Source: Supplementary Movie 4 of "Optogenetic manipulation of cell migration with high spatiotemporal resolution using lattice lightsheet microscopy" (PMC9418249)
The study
The authors add a position-controllable Bessel beam to a lattice lightsheet microscope, so that light-sensitive proteins can be activated in chosen parts of a living cell while the cell is imaged in 3D.

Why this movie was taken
It tests a 488 nm activation beam shifted along its propagation direction, aimed at the basal area of the cell. The cell (human osteosarcoma line U2OS) expresses CRY2olig, which oligomerises in blue light, fused to the red fluorescent protein mRuby3, imaged with a 560 nm lattice lightsheet. Colour codes depth, not brightness; no colour key is printed. The grey line appears to be the cell outline. The large panel is the XY' projection; the strips above and at left appear to be XZ' and Y'Z'. One stack every 3 s, stacks 0 to 60 (0 to 3 min); stimulation starts at stack 20 (1 min). No scale bar. The beam type is not printed in the frames; it is taken from the caption number and file order.

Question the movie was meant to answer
Does the distribution of CRY2olig-mRuby3 signal change after stimulation with the shifted beam, and if so when, where and at what depth?

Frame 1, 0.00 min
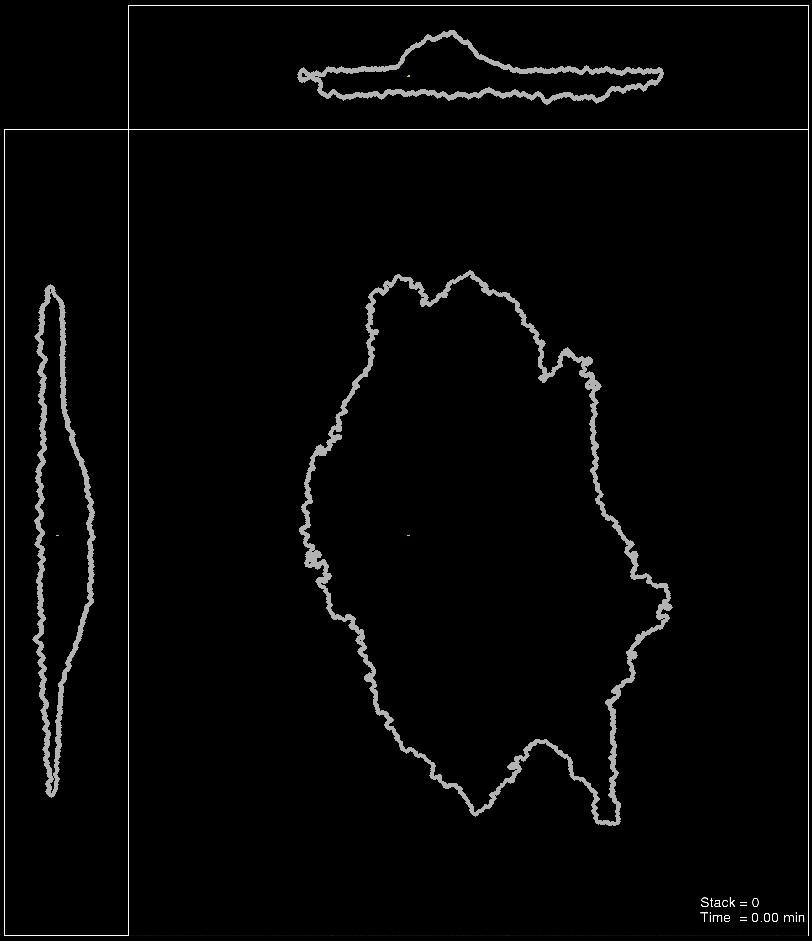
This U2OS cell is spread on its substrate, flat underneath with thin margins and several pointed corners, and it rises into a single dome that probably holds the nucleus. The cell carries CRY2olig-mRuby3, a mutant of the plant photoreceptor cryptochrome 2. In other work, its flavin cofactor absorbs blue light and the protein changes shape, so freely diffusing molecules stick together within seconds to tens of seconds, in nucleus and cytoplasm alike (PMC5482817), and come apart only slowly in the dark. The 560 nm imaging light should barely excite that flavin, so the cell can be watched without switching the protein on. From 1 min, a shifted 488 nm beam will test whether clusters form mainly near the basal side, or whether diffusion of activated molecules and light above and below the target spread the response.

The cell is now in its unstimulated state. Apart from one tiny speck inside the cell, below the dome's top and away from the margin, no CRY2olig signal shows in any projection. The protein is probably dispersed through the cytoplasm and the nucleus, as it is in unstimulated cells of the same study shown without depth coding, with its diffuse fluorescence hidden by the display threshold; an empty interior cannot mean the protein is absent. The speck may be a small pre-existing aggregate or noise; one frame cannot decide.

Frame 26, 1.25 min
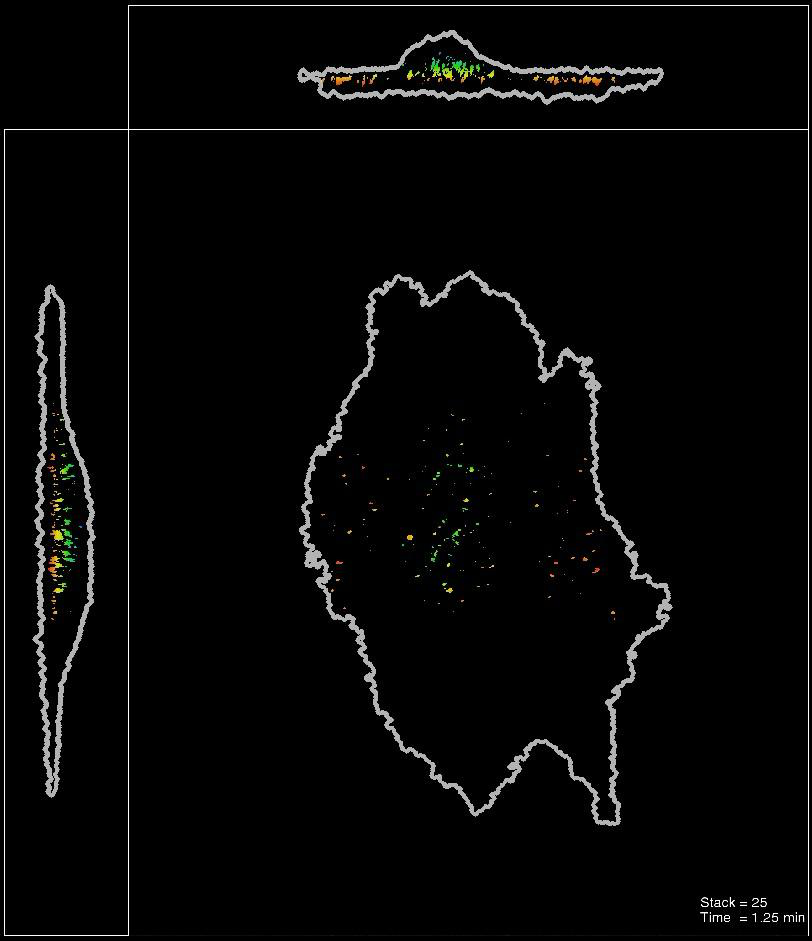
CRY2olig stays dispersed through the full minute of 560 nm imaging and starts gathering only after the blue beam comes on, so the imaging light alone does not drive clustering here. The first new puncta appear in the dome within about 3 s, faint and few; by 1.15 min nearly all of some 15 puncta lie there. The thin flanks join from 1.20 min, and by 1.25 min roughly 80 puncta form a band across the cell's middle, about a third of the cell's length, with both ends empty. Activated molecules probably bind one another faster than they diffuse along the cell, concentrating mRuby3 enough to cross the display threshold.

In depth, the earliest dome puncta sit between about a third and half of the dome's height, and the flank puncta lie near the middle of the flank's thickness rather than against the substrate side of the outline. The response therefore starts at mid-depth in the thickest region and not at the basal surface. A longer light path, more protein in the thick part or the beam's actual height could explain this, and faint early puncta could also cross the threshold sooner there. Whether the dome puncta are inside the nucleus or around it is unclear.

The early speck recurs at the same spot in every stack before stimulation and brightens once the beam is on, so it is a small aggregate that captures activated protein. The unchanged outline may be a fixed overlay, so it says little about cell movement.

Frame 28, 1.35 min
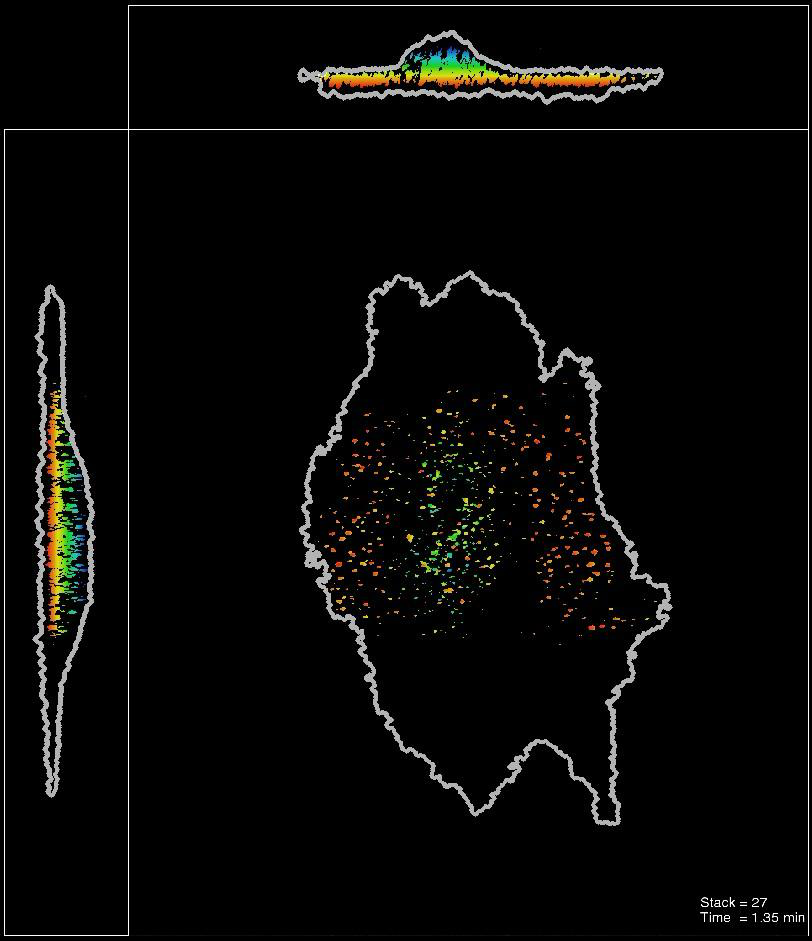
CRY2olig oligomerisation is accelerating: in 6 s the puncta have gone from about 80 to roughly 400, with the largest step in the last 3 s. The cell is mostly gaining new clusters rather than enlarging old ones, as expected if activated molecules nucleate at many sites at once and each oligomer then crosses the display threshold. The early aggregate keeps its place and grows a little, so it captures activated protein, but it accounts for almost none of the new signal.

The flanks fill in most strikingly, with clusters forming a nearly continuous layer across the cell near the middle of the flank's thickness. In the dome, clusters now extend both upward, close to the top, and downward, from the mid-depth zone where they began. Weaker light above and below the beam's centre, or activated molecules diffusing in both directions, could explain this.

Along the cell, the band has widened only slightly and both ends stay empty. Confinement is therefore holding better laterally than in depth, probably because oligomers diffuse slowly once formed.

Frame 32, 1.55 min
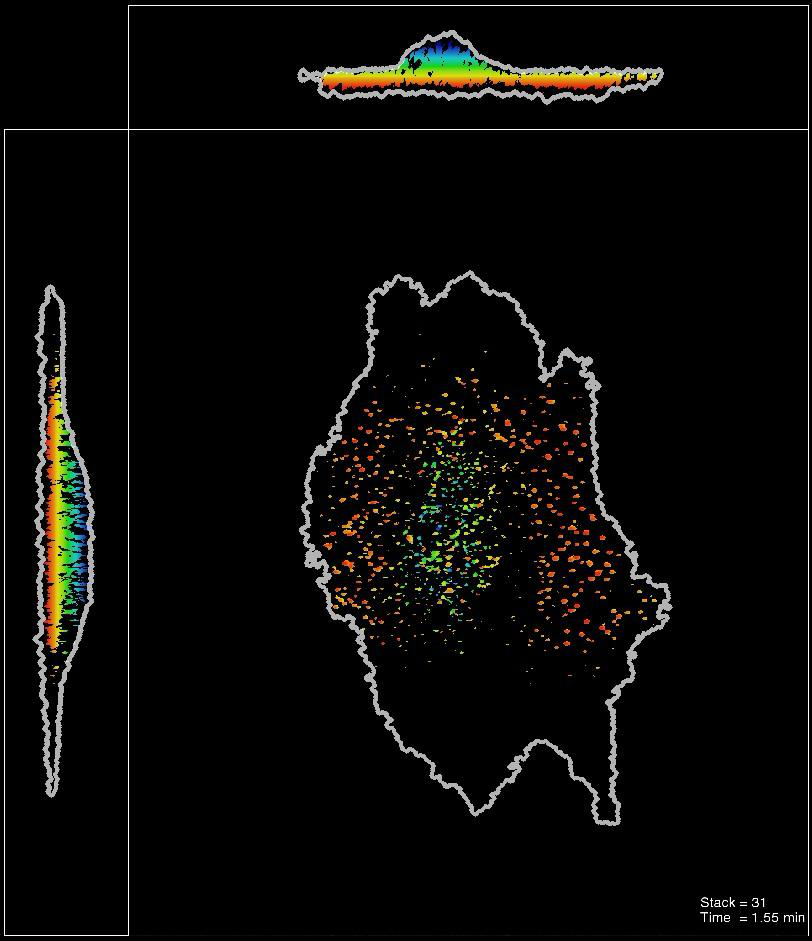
CRY2olig is still being recruited into clusters, and in the flanks assembly now adds growth to nucleation: over 12 s many flank puncta become larger while new ones appear between them. They are probably capturing activated molecules or merging with close neighbours, though I cannot follow single mergers. The dome's clusters stay smaller and more crowded.

Clusters now reach the dome's top, so 33 s into stimulation the response spans nearly the full cell height. The low layer is still the most continuous, but a basal target has not given a basal-only response.

The band is also creeping toward both ends, led by sparse, tiny puncta. This qualifies my point about slow oligomers: activated monomers or small oligomers probably diffuse outward before clustering, though accumulated dose from the beam's weak edges would look similar. Both tips remain empty. A sparse pocket beside the dome persists within the band, perhaps where organelles exclude the protein.

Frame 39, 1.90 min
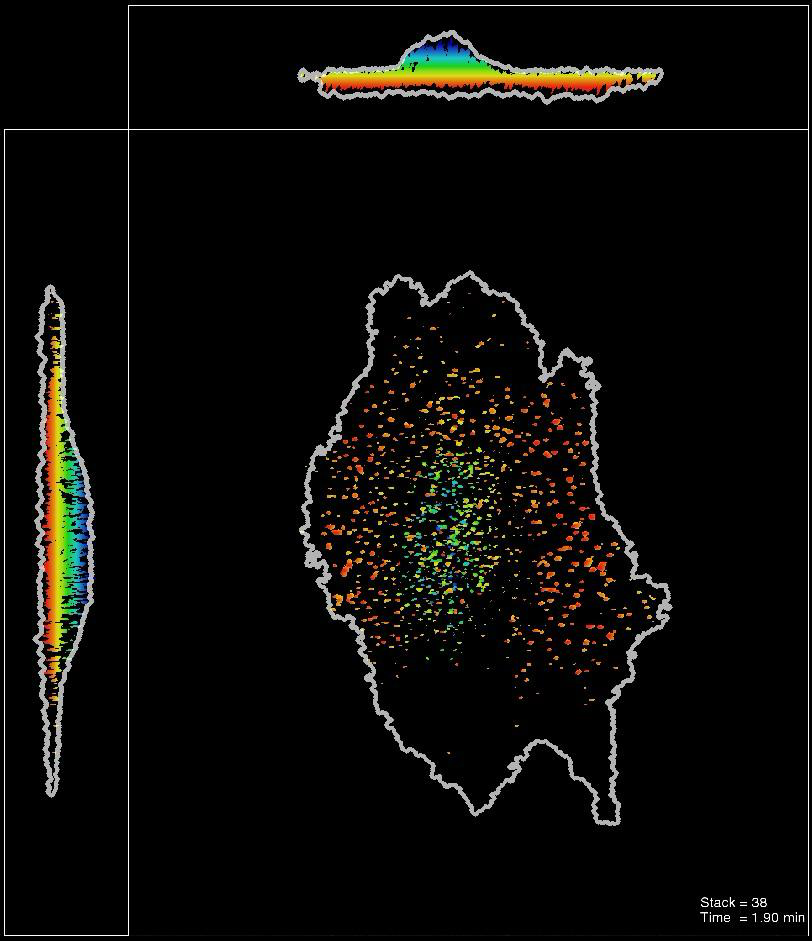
CRY2olig clustering is now spreading along the cell faster than it is intensifying at its centre. Over 21 s, new puncta advance steadily into the two-lobed end and nearly reach its margin, while the opposite, pointed end gains only scattered specks, the first of them about 10 s behind. If activated monomers or small oligomers diffuse out and then cluster, this gradual, sparse front is expected, but the asymmetry needs something more: an off-centre beam with a weak edge on that side, or easier access through the cytoplasm there. The frames cannot separate these.

The advancing puncta lie low relative to the dome, as they must in so thin a margin. The dome keeps gaining small clusters from near its floor up to its top, so no basal layer becomes dominant with time.

Near the side margins, a few clusters have become large and irregular, which fits merging of neighbours as well as continued capture. The sparse pocket beside the dome is partly filling with tiny puncta, so organelles, if they are there, only partly exclude the protein.

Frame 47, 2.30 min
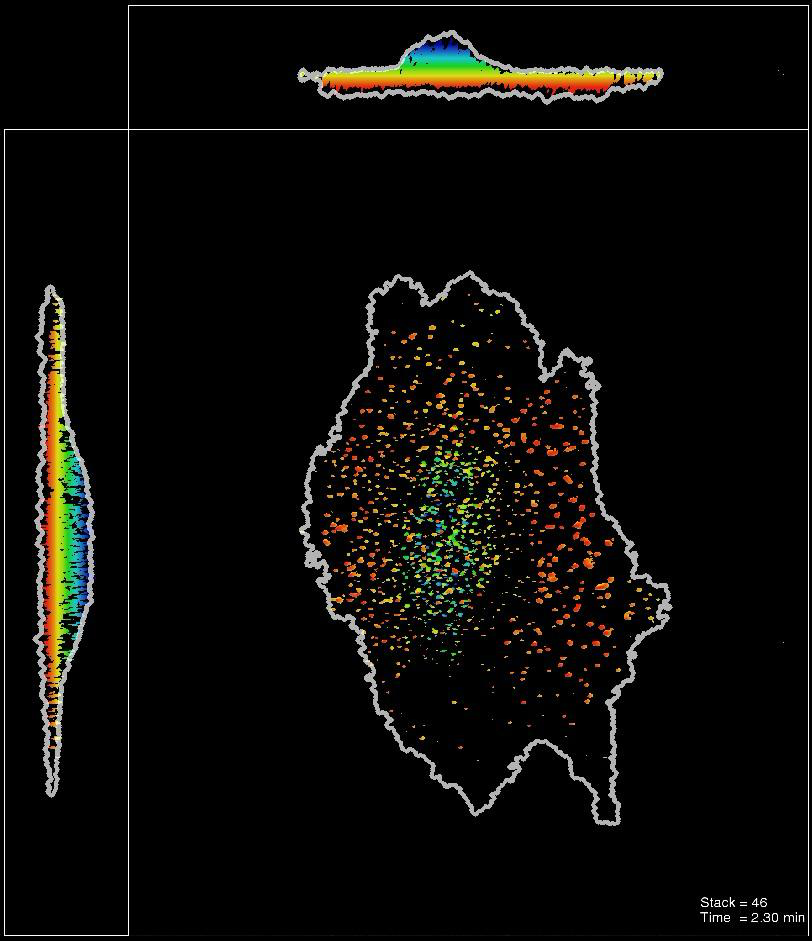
CRY2olig clustering is nearing a plateau in the middle of the cell but still extending into the ends. Over these 24 s the dome gains signal only slowly and the flank away from the side protrusion changes little. In the flank on the side-protrusion side, clusters become fewer and larger while their total area stays level, so neighbours there are probably starting to merge once little new protein is being added. The local pool of free, activatable protein is probably running low mid-cell, which would slow further capture. No region visibly dissolves, as expected from CRY2olig's slow dark reversal, though continued illumination could also maintain the clusters.

In the two-lobed end, new puncta come close to the margin and earlier ones enlarge. The pointed end, nearly empty before, gains sparse puncta and roughly triples its clustered area, so its response was delayed rather than blocked. Late, weak clustering farthest from the original band fits outward diffusion of activated molecules, but low stray light accumulating over time still fits too.

In depth, clusters occupy nearly the whole cell height and no layer near the base stands out. The pocket beside the dome stays sparse, supporting partial exclusion there.

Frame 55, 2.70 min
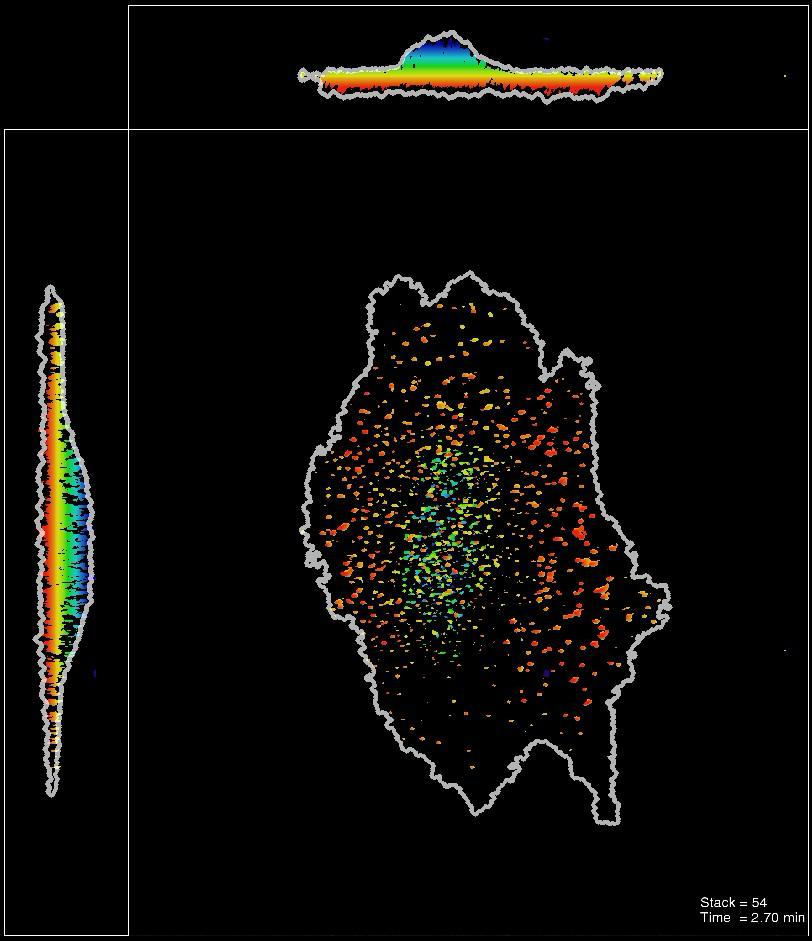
CRY2olig clusters are coarsening in the flank on the side-protrusion side, while the response still extends into both ends. In that flank the number of clusters falls again, from about 42 to 37, with the total clustered area almost unchanged. Near the margin, a string of four or so neighbouring clusters links into a chain over several stacks and then draws up into one compact aggregate by 2.65 min. Fewer, larger clusters at constant total favour merging there over capture of free molecules, perhaps helped by cytoplasmic movement, though projection can also make close clusters appear joined. The opposite flank does not coarsen this way, and the dome stays crowded with small clusters to its top, gaining only slowly.

In the two-lobed end, existing puncta enlarge and gaps near the margin fill. The pointed end gains more scattered puncta, now well toward its tip, but they remain small and sparse, as expected where activated protein arrives late or light is weakest. The response is therefore now almost cell-wide, graded along the cell but not confined to the base. A bright object above the cell moves in from outside it between 2.60 and 2.70 min; it is probably floating debris and not part of the response.

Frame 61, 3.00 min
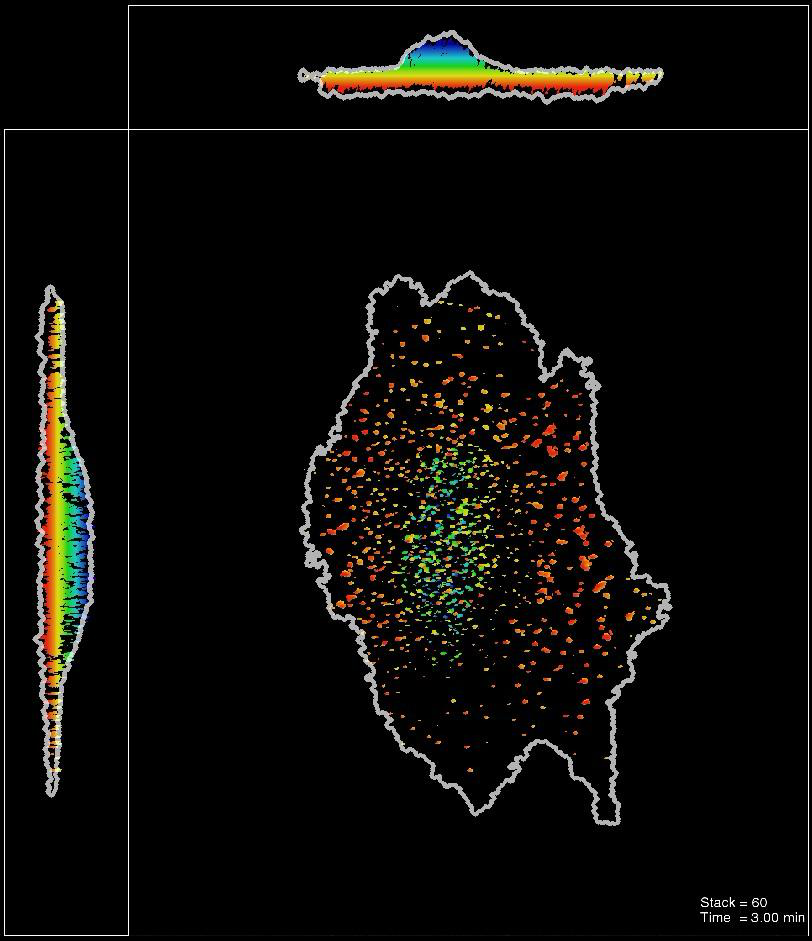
CRY2olig clustering is close to a steady state: over the last 18 s the dome and flanks keep much the same number and total area of clusters, and only the periphery still changes slightly. In the pointed end the scattered puncta persist and a few more appear, so weak assembly probably continues where activated protein or light is scarcest. Mid-cell, depletion of free protein probably limits further growth, while slow dark reversal, continued illumination or both maintain the clusters.

In the side-protrusion flank, large irregular aggregates change shape from stack to stack but mostly hold together. The aggregate that drew up from a chain stays one body to the end, which supports merging; a neighbouring one separates into pieces for a single stack and rejoins in the next, so some of the joining is only contact, or an effect of projection and thresholding.

In depth, clusters still span from near the base to the dome's top. Two minutes of the basally aimed beam thus leave a response graded along the cell but not restricted to its base. The quiet minute before stimulation ties the response to the blue light, but without a beam map, diffusion and stray light cannot be separated.

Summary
CRY2olig is a blue-light-sensitive protein. In other work, its activated molecules stick together within seconds to tens of seconds and separate slowly in the dark. In this U2OS cell it showed one persistent speck and no other lasting cluster through the first minute of imaging; the dispersed protein probably lay below the display threshold. Within about 3 s of stimulation a few faint puncta appeared in the dome, at mid-depth. The flanks joined from 1.20 min, and a band of about 80 puncta at 1.25 min became roughly 400 by 1.35 min. Clusters spread up and down through the dome and reached its top by 1.55 min. Clustering then advanced into the two-lobed end; the pointed end gained its first specks about 10 s later and filled more sparsely. From about 2 min the middle of the cell changed slowly, probably because free protein was running low, while clusters in the side-protrusion flank became fewer and larger at constant total area, which fits merging. No region visibly dissolved. Activated molecules diffusing outward, or weak stray light, could explain the spread.

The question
Yes, the distribution changes, from almost no visible clusters before 1.00 min to clusters across most of the cell at 3.00 min. The quiet first minute is the cell's own baseline: 560 nm imaging did not start clustering, and the change follows the blue light within seconds. Clusters begin in the dome (1.05 to 1.15 min), extend across both flanks as a mid-cell band about a third of the cell's length (1.25 min), and cover about two thirds of the length by 3.00 min. In depth, the response does not start at the base: the first dome clusters lie between a third and half of its height, flank clusters lie near mid-thickness, and the lowest part of the cell fills only gradually. The movie therefore shows no basal restriction. In the study's other cells, the movie captioned Bessel fan fills a narrow band to full height within 3 to 6 s, and the one captioned single Bessel beam gives a compact patch in the lower cell, so restriction in depth can be seen with this display. Without a beam map, this movie cannot show where light activated the protein.

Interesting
First, dome clusters stay smaller than flank clusters; at 3.00 min the typical cluster in the side-protrusion flank covers about twice the area of one in the dome, while the other flank lies between. If the dome holds the nucleus, chromatin could restrict cluster movement and growth; in other cells CRY2olig also clusters in the nucleus, at speckle-like sites (PMC5482817). Viewing through a thicker column also adds crowding. A nuclear marker with cluster sizes measured in 3D would test this.

Second, the two-lobed end responds before the pointed end and stays more densely filled near the original band. Easier diffusion, more protein or an off-centre beam could cause this. I am confident of the asymmetry, not of the cause. Mapping the beam in dye, shifting it along the cell, and measuring mobility by photobleaching in both ends would separate these.

Third, a pocket beside the dome stays sparse and gains mainly tiny puncta. Organelles such as the Golgi may partly exclude the protein; this is a guess, since lower expression or local light differences also fit. Organelle markers and unthresholded mRuby3 images before stimulation would test it.

